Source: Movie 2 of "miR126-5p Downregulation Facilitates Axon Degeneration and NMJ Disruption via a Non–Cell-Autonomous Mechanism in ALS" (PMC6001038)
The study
The authors use ALS mouse models and compartmentalized microfluidic cultures to ask whether signals reaching the far ends of motor axons, including the secreted guidance protein Semaphorin 3A (Sema3A), influence the axons.

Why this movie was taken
Ventral spinal cord explants from healthy HB9::GFP mouse embryos were grown in one compartment of a microfluidic chamber, and their axons extended through microgrooves into a separate distal compartment, with no muscle cells. Sema3A was added to the distal compartment only; a companion movie shows control medium. Green is GFP expressed under the motor-neuron promoter HB9, so it marks motor axons. Single panel, showing axons in the distal compartment; cell bodies are in the other compartment. The printed clock runs from 0 to 555 min in the usable frames; the text gives 16 h of imaging. The frame interval and the exact moment of Sema3A addition relative to 0 min are not stated. Scale bar 50 µm according to the caption (the printed label is hard to read).

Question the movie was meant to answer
How do the distal parts of healthy motor axons behave over several hours when Sema3A is applied only to them?

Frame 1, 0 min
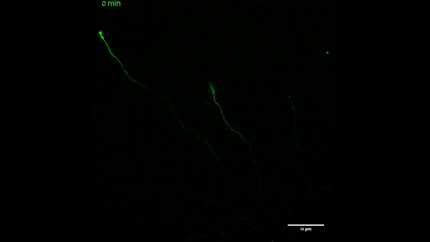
These are the far ends of motor axons, cut off from direct view of their cell bodies, which sit in the other compartment and supply them by transport through the microgrooves. With no muscle here, each axon has no synaptic target and depends on its growth cone, where actin dynamics probe the surroundings and microtubules advance behind to extend the shaft. In other neurons, Sema3A binds neuropilin-1 and plexin-A receptors and signals through regulators such as CRMP2 to disassemble actin and destabilise microtubules, which can collapse the growth cone and pull the axon back. Local application asks whether motor axon tips read this cue themselves, and whether they stall, retract, turn or degenerate.

At clock 0 the HB9::GFP axons look structurally intact. The longest can be followed for more than 200 µm as a largely continuous process ending in a bright, compact tip, while its neighbour ends in a broader, frayed tip that is probably a spread growth cone. A third axon is much fainter. GFP is strongest toward the tips, probably because they hold more cytoplasm; the faint proximal stretches may be thin or out of focus, so they are not evidence of damage. Because the time of Sema3A addition is unknown, this may not be an untreated baseline.

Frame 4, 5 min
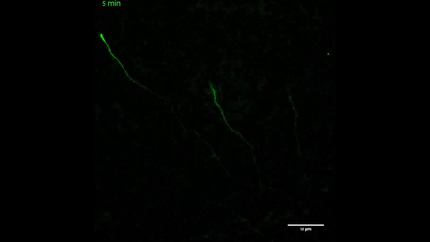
Over these first 5 minutes the motor axons hold their length, and the only likely response is remodelling of one tip. The longest axon's end changes from a small knob, wider than the shaft, to a narrower, tapered club. Growth cones reshape this fast when actin-based protrusions at their edge are withdrawn, while the microtubule-supported shaft can stay in place. In sensory neurons, Sema3A can collapse growth cones within minutes to tens of minutes, so this could be an early step of that kind. Ordinary growth cone pausing or a small focus change could look the same.

The tip lies only about 1–2 µm further back once a small drift of the whole field is allowed for, too little to call retraction. The neighbouring axon keeps its frayed end and the faint third axon still reaches its earlier endpoint, so there is no shared collapse. The shafts show no new beading or breaks, which argues against rapid degeneration.

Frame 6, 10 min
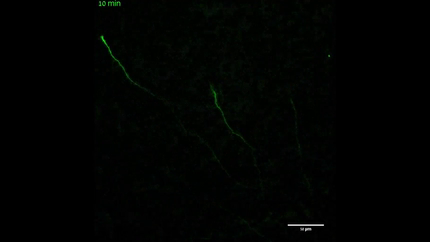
The motor axons hold their ground over this interval, with no measurable advance or retraction. All three tips shift by about 3 µm in the same direction as an isolated speck away from the axons, so the field drifted and the axons did not shorten. The longest axon keeps the narrow, club-like end it had at 5 min, and the slight setback suggested then has not grown. If its growth cone did withdraw some edge protrusions, the shaft has not followed, so its microtubules and adhesions are probably still holding it in place. A paused growth cone would look the same.

The neighbour keeps its frayed end, and no shaft shows new beading or breaks. Faint proximal stretches of the longest and third axons are easier to follow now, which supports the earlier reading that they are thin or out of focus rather than damaged. Any Sema3A effect on axon length is therefore not yet visible.

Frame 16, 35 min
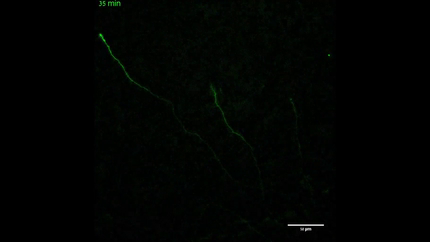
The motor axons still keep their length at 35 min, so Sema3A has produced no visible retraction. The longest axon's tip has become a compact knob again and lies about 2–3 µm further forward relative to the isolated speck. That is a very small gain for 25 minutes, compatible with a growth cone that is nearly paused, and close to what focus and shape changes could produce. It weakens the idea from 5 min that the tapered end began a retraction. A knob without visible spread could be a growth cone with little protrusive actin, as after partial collapse, but GFP fills cytoplasm and may miss thin filopodia.

The neighbour's frayed end and the third axon's endpoint stay in place, so tip shape differs between axons without a shared response. The longest axon's shaft can now be followed continuously around its proximal bend, further evidence that its earlier gaps were not breaks. Its microtubule core is probably intact, with adhesions holding its path.

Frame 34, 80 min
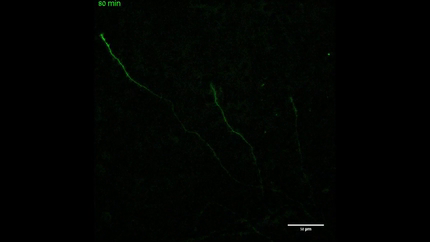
The motor axons still hold their length at 80 min, so at least 80 minutes of the recording have passed without sustained retraction or useful advance. Against the isolated speck, the longest axon's tip sits about 2 µm back, cancelling the similar gain seen at 35 min. Both shifts are best read as a stalled growth cone fluctuating around one position.

What changes is where its cytoplasm sits. The compact knob becomes smaller, more irregular and about a fifth dimmer over its last 15 µm, while from about 60 min a small swelling stands out roughly 16 µm behind it. GFP-filled cytoplasm, membrane or organelles may be shifting out of a less active growth cone, though a focus change at the tip could contribute. The neighbour and third axon keep their endpoints, and no shaft has broken up. Stalling fits Sema3A suppressing protrusion, but slow growth without a target would look the same.

Small GFP-positive puncta became visible between the neighbour and third axon from about 55 min. They lie off the followed shafts, so they could be debris or parts of another thin process coming into focus, and are not evidence that these axons are fragmenting.

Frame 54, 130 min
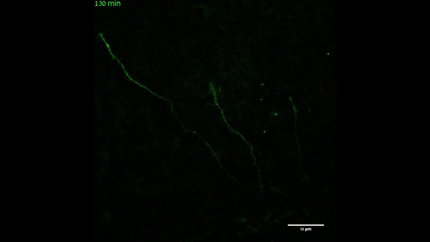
The motor axons remain stalled at 130 min. Relative to the isolated speck, all three tips moved less than about 2 µm in 50 minutes, so Sema3A has caused neither net retraction nor turning so far. The longest axon keeps redistributing its contents, however: GFP over the last 15 µm falls by about another third while the swelling behind it brightens. Cytoplasm or organelles are probably collecting behind a thinning tip that stays attached. The tip leaving focus is possible, but bleaching would not brighten the swelling.

The membrane also remodels locally. A short side spur about 35 µm behind the tip, seen on and off since about 65 min, is clear now and is probably a small actin-based protrusion. A single swelling on a continuous shaft is not the serial beading expected of degeneration. The neighbour keeps its frayed end, so a uniform collapse is still absent.

The puncta between the neighbour and third axon are brighter, and another became clear by about 105 min. They stay fixed relative to the axons, which argues against cargo being transported and favours adherent debris or remnants of a thin process. A focus change could also contribute, since some faint proximal axon stretches dim.

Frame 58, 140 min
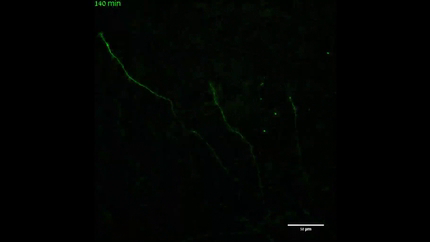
The motor axons remain stalled, and nothing in these 10 minutes indicates that Sema3A has triggered retraction or degeneration. All three tips keep their positions to within about 1 µm of the isolated speck. The longest axon's swelling holds its place over this interval, so it is not fast cargo passing through, while its side spur is less distinct. The tip ahead of the swelling is dimmer and slightly fanned, so some spread growth cone membrane probably remains there.

The neighbour's frayed end is slightly dimmer but still spread, so its growth cone has not clearly collapsed. The longest axon's shaft fades just beyond its proximal bend, leaving an apparent gap. Its ends have not pulled apart or formed bulbs, and faint proximal stretches of the other axons dim too, so a focus or brightness change is likelier than a break. The shaft's microtubules and adhesions are probably still holding, though a stalled axon could also simply be pausing without a target.

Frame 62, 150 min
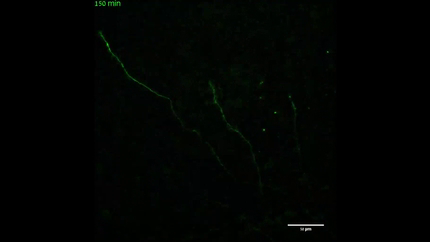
The motor axons stay stalled at 150 min, their tips keeping within about 1 µm of their positions relative to the isolated speck, so Sema3A has still caused no measurable retraction. The longest axon's shaft can again be followed through the stretch just beyond its proximal bend, which confirms that the apparent gap at 140 min was not a break. A fainter stretch now lies further back, probably from the same focus or brightness changes, so it does not show damage either.

The longest axon's swelling now sits about 2 µm further from the tip, so its contents may be creeping backward inside a shaft that is not shortening. Its side spur spreads again at 145 min and is still faintly present, so the protrusion has not been lost. The neighbour's frayed end looks slightly narrower and its distal shaft more uneven, which could be early growth cone remodelling or a sharper focal plane. The third axon's bright tip is joined to its shaft only by a fainter stretch. This may be thinning, but without displacement of the tip it is not evidence of fragmentation.

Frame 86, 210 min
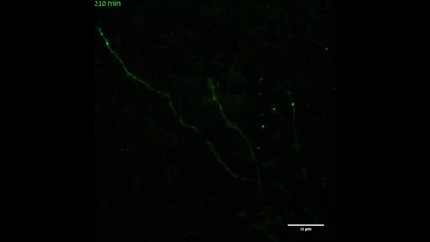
The clearest change is in the third motor axon, which now holds most of its distal GFP in a bulb about 17 µm behind its tip, while the bead at the tip has faded. The switch appears between about 170 and 180 min and persists. Because the bulb sits where a slight thickening already lay, cytoplasm has probably drained into it from a thinning tip, as in early retraction. A faint end still reaches the old endpoint, so the axon has not measurably shortened, and refocusing could exaggerate the contrast.

The longest axon shows a slower version of the same shift. A second small swelling forms about 9 µm behind its leading edge as the knob at the tip fades, and the older swelling creeps about 3 µm further back in this hour. Both suggest cytoplasm or organelles moving out of the tip while the shaft stays anchored, without breakup. Its leading edge and the neighbour's tip stay within about 2 µm of their places relative to the isolated speck. The side spur is no longer visible.

The longest axon's proximal shaft can now be traced to the neighbour's, suggesting they cross or share a path; it probably came into focus. The puncta between axons stay fixed.

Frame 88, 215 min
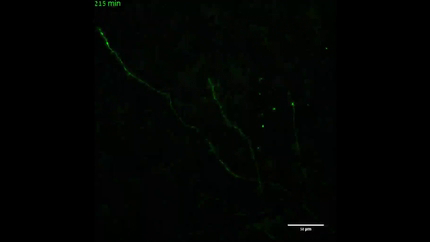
The motor axons remain stalled over these 5 minutes, with all three ends within about 1 µm of their positions relative to the isolated speck. The third axon's bulb has not moved and the stretch beyond it is fainter still, though a trace reaches the old endpoint. This fits a thinning tip whose cytoplasm has collected behind it, but other faint processes also dim here, so further draining is not established. If this is early retraction, the bulb is not yet travelling back along the shaft.

The neighbour's end resolves into a slim main process with a faint short prong beside it. The prong was already faintly present at 210 min, so this is probably sharper focus on a forked or spread growth cone rather than a new branch or a collapse. The proximal shafts look patchier, but their segments keep their path without recoiling, so this is not evidence of fragmentation.

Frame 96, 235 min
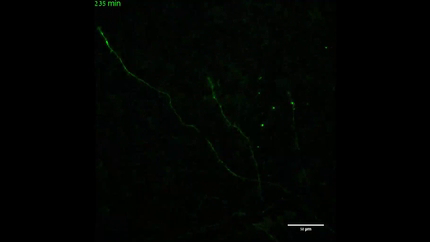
The motor axons remain stalled. All three ends stay within about 1 µm of their positions relative to the isolated speck, so Sema3A still causes no measurable retraction. The longest and neighbouring shafts look thinner and more even, which makes the patchiness at 215 min a focus effect rather than early fragmentation. One gap of about 15 µm persists in the longest axon's proximal shaft even as both sides sharpen. Its ends neither recoil nor form bulbs, so a stretch leaving the focal plane remains likelier than a break.

The third axon's bulb stays in place, and its faint endpoint is clearer again, which argues against continued draining of the tip. A smaller bead now appears about 7 µm behind the bulb, on a thin, uneven shaft. It could be local cytoplasmic accumulation or early beading, but needs to persist.

A short spur is visible again about 35 µm behind the longest axon's tip, probably renewed actin protrusion there, or the earlier one returning to focus.

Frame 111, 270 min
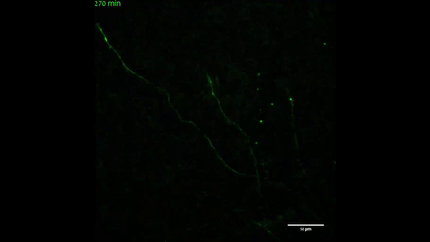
The motor axons remain stalled through these 35 minutes. All three ends shift about 5–6 µm in the same direction as the isolated speck, so this is field drift; relative to the speck, each tip stays within about 1–2 µm of its place. Sema3A has therefore still caused no measurable retraction by 270 min, and shaft adhesions and microtubules are probably holding.

The gap in the longest axon's proximal shaft narrows from about 15 to 11 µm as its edges become visible, which strengthens the focus explanation over a break. Its swelling and a small spur persist, so that local remodelling is long-lived.

The third axon keeps its bulb and faint endpoint, and the bead behind the bulb is only weakly visible, so neither draining nor beading is progressing. The neighbour's end shows a brighter core with its faint side prong retained, possibly cytoplasm concentrating within a still-forked growth cone, or sharper focus. Without the control, stalling cannot be attributed to Sema3A.

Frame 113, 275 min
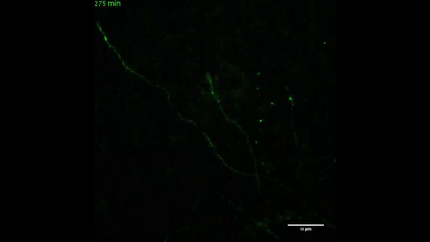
The motor axons remain stalled over these 5 minutes. All three ends keep within about 1–2 µm of their positions relative to the isolated speck, so Sema3A still causes no measurable retraction.

The gap in the longest axon's proximal shaft widens again to about 14 µm, but its two edges do not pull apart. The tip-side edge fades while the opposite edge extends a few micrometres, so the unseen stretch shifts along the shaft, as a changing focal plane would produce. Further back, the shaft again traces to the neighbour's, and faint processes elsewhere emerge, supporting refocusing.

The neighbour's end looks blunter, with its side prong still faintly present, so its growth cone has probably not collapsed. Its shaft is dimmer and more uneven, with a small bead behind the persistent swelling. The third axon's bead behind its bulb is distinct again on a patchy shaft. Both could be early beading, but earlier patchiness reversed, so persistence matters.

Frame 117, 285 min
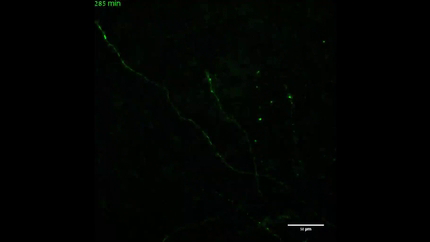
The longest motor axon's shaft is intact: the stretch that was missing at 275 min shortens by 280 min and is continuous at 285 min, along the same path. A severed shaft would be unlikely to rejoin so neatly, so the gap came from focus or brightness. This shaft can also be followed past the neighbour's, which favours two axons crossing over a shared path.

All three ends stay within about 1 µm of their positions relative to the isolated speck, so Sema3A still causes no measurable retraction.

The main local change is in the neighbour's end, where the elongated bright core resolves into a compact bead about 11 µm behind the tip. Cytoplasm or organelles may be gathering as the growth cone narrows, but its faint side prong remains, and sharper focus could contribute. The third axon keeps its bulb and the bead behind it, while its shaft appears as sparse dots. Persistence makes local beading more plausible, without establishing fragmentation.

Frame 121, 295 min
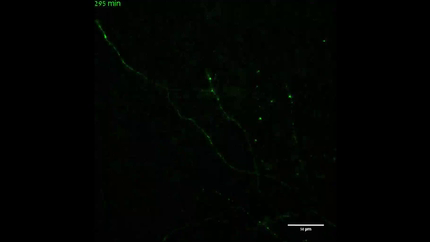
The neighbouring motor axon now shows the clearest candidate for serial beading. Its distal shaft resolves into a row of at least four beads, about 10–20 µm apart, running back from the compact bead behind its tip. The front two were already present at 285 min and keep their places, so this is not cargo moving along the shaft. Cytoplasm or organelles may be collecting where the cytoskeleton is locally disturbed, as in early axon degeneration. Faint shaft still joins the beads, however, and sharper focus could reveal existing varicosities.

A fainter process below the crossing, a thin smooth line at the start of the recording, is now also a row of dots, first recognisable at about 275 min. Beading is therefore appearing in several processes at nearly the same time, which favours a real change in the axons, although this faint process is sensitive to focus.

The neighbour's frayed end beyond the first bead has dimmed but still reaches its old endpoint. A faint side process at the second bead was already visible at clock 0, so the beads include sites where the shaft branched earlier.

All three followed axons remain stalled, within about 1 µm relative to the isolated speck, so Sema3A still causes no measurable retraction. The longest axon's shaft dims ahead of its first bend without its edges recoiling, so this is not evidence of a break.

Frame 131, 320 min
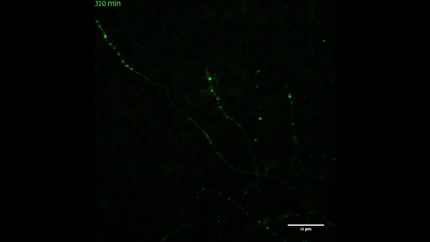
Serial beading now spreads to the longest motor axon, making early distal degeneration a stronger possibility. Its smooth distal shaft starts to bead by about 305 min, and by 320 min a row of beads, mostly 7–12 µm apart, spans roughly the last 90 µm, including a new bead at the old tip. The beads hold their positions while the shaft between them dims, as if cytoplasm and stalled organelles were collecting where microtubules are locally disrupted. Blebbing or swelling under osmotic or light stress could look similar. The more proximal shaft stays smooth, so the change is probably distal first.

The neighbour's beads also persist and become rounder, and its side prong now appears as dots. The side process at its second bead remains faintly visible. The lower process keeps brightening as a row of dots, so its beading is lasting too.

All three ends hold their positions, so this is not retraction. The longest axon's middle stretch fades from about 310 min without recoil, which may be thinning or defocus. One punctum between the axons disappears in a single step between 300 and 305 min while the others stay. It may have detached as loose debris, or been a GFP-filled fragment of a thin process that emptied.

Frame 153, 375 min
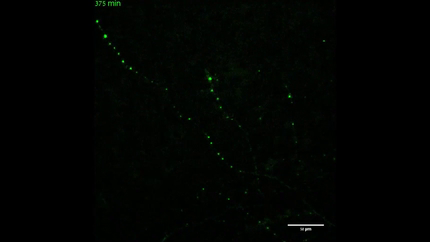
The longest motor axon is now breaking up in place, the pattern expected of degeneration rather than retraction. Its proximal 100 µm, up to where it crosses the neighbour, is still largely smooth at 345 min and carries a row of beads by 355 min. By 375 min most beads, many 9–17 µm apart, look isolated, and all hold their positions. The tip keeps its place too.

Beading has therefore spread backward from the last 90 µm, taking in this stretch, and the faded middle stretch, almost at once. In other axons, SARM1 activity leads from ATP loss to calcium influx before fragmentation (PMC8612704). Beads are not all sealed yet: one distal bead drains over about 355–370 min while the beads on both sides brighten, so threads too thin to detect probably still carry cytoplasm between them.

The middle stretch's fading at 320 min was probably thinning, not just defocus. The shaft beyond the crossing remains faintly continuous, favouring distal-first loss.

Among the puncta between the axons, one vanishes at 355 min and the brightest loses about three quarters of its signal at 365 min, each in one 5-minute step. Such sudden emptying suggests GFP-filled remnants of a process that degenerated earlier, though detachment could explain the vanished one.

The neighbour's beads persist on a dimming shaft, and the third axon keeps fewer dots behind its bulb. From these frames alone, Sema3A cannot be separated from light or culture stress.

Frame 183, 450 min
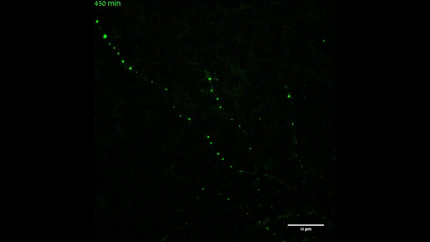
The neighbouring motor axon now breaks up along its more proximal shaft, following the longest axon after a delay. At 375 min a thin but continuous shaft still ran about 70 µm from its rearmost bead to the crossing. By 385 min a bead starts to form on that stretch, by 410 min it stands out while the shaft around it fades, and by 450 min only isolated dots mark the path, including beyond the crossing. The third axon gains a similar row of dots, about 16–21 µm apart, further back. The order in the neighbour, with its tip beading first, supports distal-first loss, probably as each shaft's cytoskeleton fails and GFP pools.

The longest axon's beads barely change and hold their positions. Just past the crossing its shaft stays mostly thread-like, so breakup has paused there rather than running steadily backward. No end retracts.

Between 445 and 450 min the neighbour's beads begin to lose their contents: one rear bead vanishes, while the two nearest the tip lose about a fifth and a third of their signal. One off-axon punctum empties over 440–450 min. The longest axon's beads and the isolated speck keep their brightness, so cytoplasm leaking from failing beads is likelier than defocus.

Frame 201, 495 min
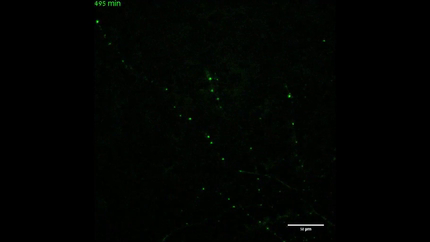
The longest motor axon's beads are now losing their contents, a step beyond fragmentation. Between 475 and 480 min three successive beads behind its tip abruptly dim or disappear, and the next one back fades in steps from about 470 to 490 min. The largest bead stays bright until 480 min but is a faint remnant by 485 min, although one small bead between it and the failed row keeps most of its GFP. The beads probably rupture or become leaky, releasing soluble GFP. In injured sympathetic axons, spheroids do become permeable and release their contents (PMC7508847). Detachment is possible, although remnants in place favour leakage. The tip bead and many middle beads stay bright, so bleaching or defocus cannot easily explain such selective loss.

Adjacent beads failing together could mean they still shared a compartment. However, a bead near the crossing and one on the neighbour vanish in the same 5 minutes with intact beads in between, so coincidence or a common stress is also possible.

The neighbour's losses continue: one bead drops by more than half at 455 min, and two rear beads vanish at 460 and 480 min. The longest axon's middle stretch loses two more by 495 min, and its proximal row one.

No end retracts. The third axon's bulb and the thread-like shaft past the crossing persist, so breakdown remains uneven.

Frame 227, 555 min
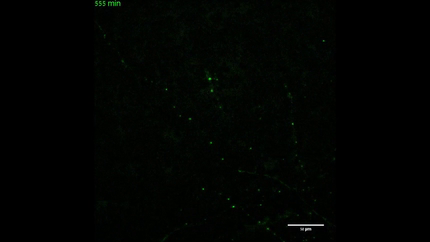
The motor axons keep losing bead contents, and the loss now includes the largest surviving swellings. The longest axon's tip bead is bright at 500 min and gone by 510 min, leaving a faint thread. A bead between its middle stretch and the crossing drops to a remnant by 500 min, and the neighbour's third bead disappears by 505 min. The third axon's bulb, stable since about 180 min, stays bright until 520 min and is a cluster of faint dots by 525 min.

Each of these beads empties within 5–10 minutes while nearby beads and the isolated speck stay bright, so membrane rupture with GFP leakage remains likelier than bleaching or defocus. The bulb never moved backward and its faint endpoint remains, so the early retraction suggested at 210 min now looks unlikely.

After 525 min, change is slight. The neighbour's bead behind its tip and some thread-like processes near the crossing survive. Overall, the distal axons stalled for about 5 hours, then fragmented in place. In the companion movie with control medium, axons filmed every 5 minutes for 620 min shift, bend and extend and end as continuous threads, without rows of beads. Long imaging alone therefore does not have to fragment these axons, which strengthens Sema3A as the trigger. The comparison is one field each, with light dose and culture health unknown.

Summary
Motor axons supported by distant cell bodies depend on their microtubules, membrane and transport to keep their far ends alive. In other neurons, Sema3A acts through neuropilin-1 and plexin-A on the cytoskeleton. Here three HB9::GFP axons stalled for about 285 min: tips stayed within roughly 1–3 µm of their places relative to a fixed speck. The stall was not wholly quiet. The longest axon's last 15 µm lost about two thirds of its GFP by 150 min, and a swelling behind it crept back by about 7 µm between 90 and 235 min. The third axon's distal GFP moved into a bulb at 170–180 min. Several apparent shaft gaps closed again, so they were not breaks. From about 275–295 min a faint lower process and the neighbouring axon formed rows of beads. The longest axon beaded over its last 90 µm by 320 min, then along its middle stretch and a further 100 µm or so at about 345–365 min. By 375 min most of its beads looked isolated, and by 450 min the neighbour's rear shaft was also dots. From 445 to 525 min many beads abruptly lost GFP, probably by leakage. At 555 min scattered beads and a few thread-like shafts remained.

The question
Healthy distal motor axons exposed locally to Sema3A stalled for about 5 hours, then beaded and fragmented where they lay. They did not grow, turn or measurably retract. The movie answers clearly how these axons behaved: the frames at 0, 130 and 235 min show the stall, 295 and 320 min the beading, 375 and 450 min the breakup, and 555 min the remnants. In the companion control movie, axons kept moving and ended as continuous threads at 620 min, without rows of beads. This supports an effect of Sema3A and makes long imaging alone a weaker explanation. It is still only one field per condition, and only three axons were followed closely here. The moment of addition, light dose and health of the unseen cell bodies are unknown, and the usable frames end before 16 h.

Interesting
First, the longest axon survives as a thread near the crossing, ending in a bead at 555 min, while everything distal is fragmented. This may be a sealed stump or a limit to how far breakdown spreads. Confidence is moderate, since this part often changed focus. Longer imaging with a microtubule or membrane marker would test it.

Second, GFP shifts out of the longest axon's tip hours before beading, while its end stays anchored. This may be early failure of the distal axon rather than simple pausing, perhaps leading through ATP loss and calcium influx to fragmentation, as in SARM1-driven degeneration (PMC8612704). I am fairly sure of the timing and unsure of the mechanism; a tip leaving focus could exaggerate the loss. Volume imaging, calcium and ATP sensors, SARM1 loss and neuropilin-1 blockade would separate these.

Third, beads first exchange contents and later empty abruptly. At 355–370 min one bead drained as both its neighbours brightened; at 475–480 min three adjacent beads failed together, but so did distant ones with intact beads between. Spheroids of injured sympathetic axons rupture and release material that promotes degeneration (PMC7508847), so leakage here might help spread the damage. Confidence is moderate for connection and rupture, low for spread. Photobleaching one bead, or adding a membrane-impermeant dye, would test the first two.

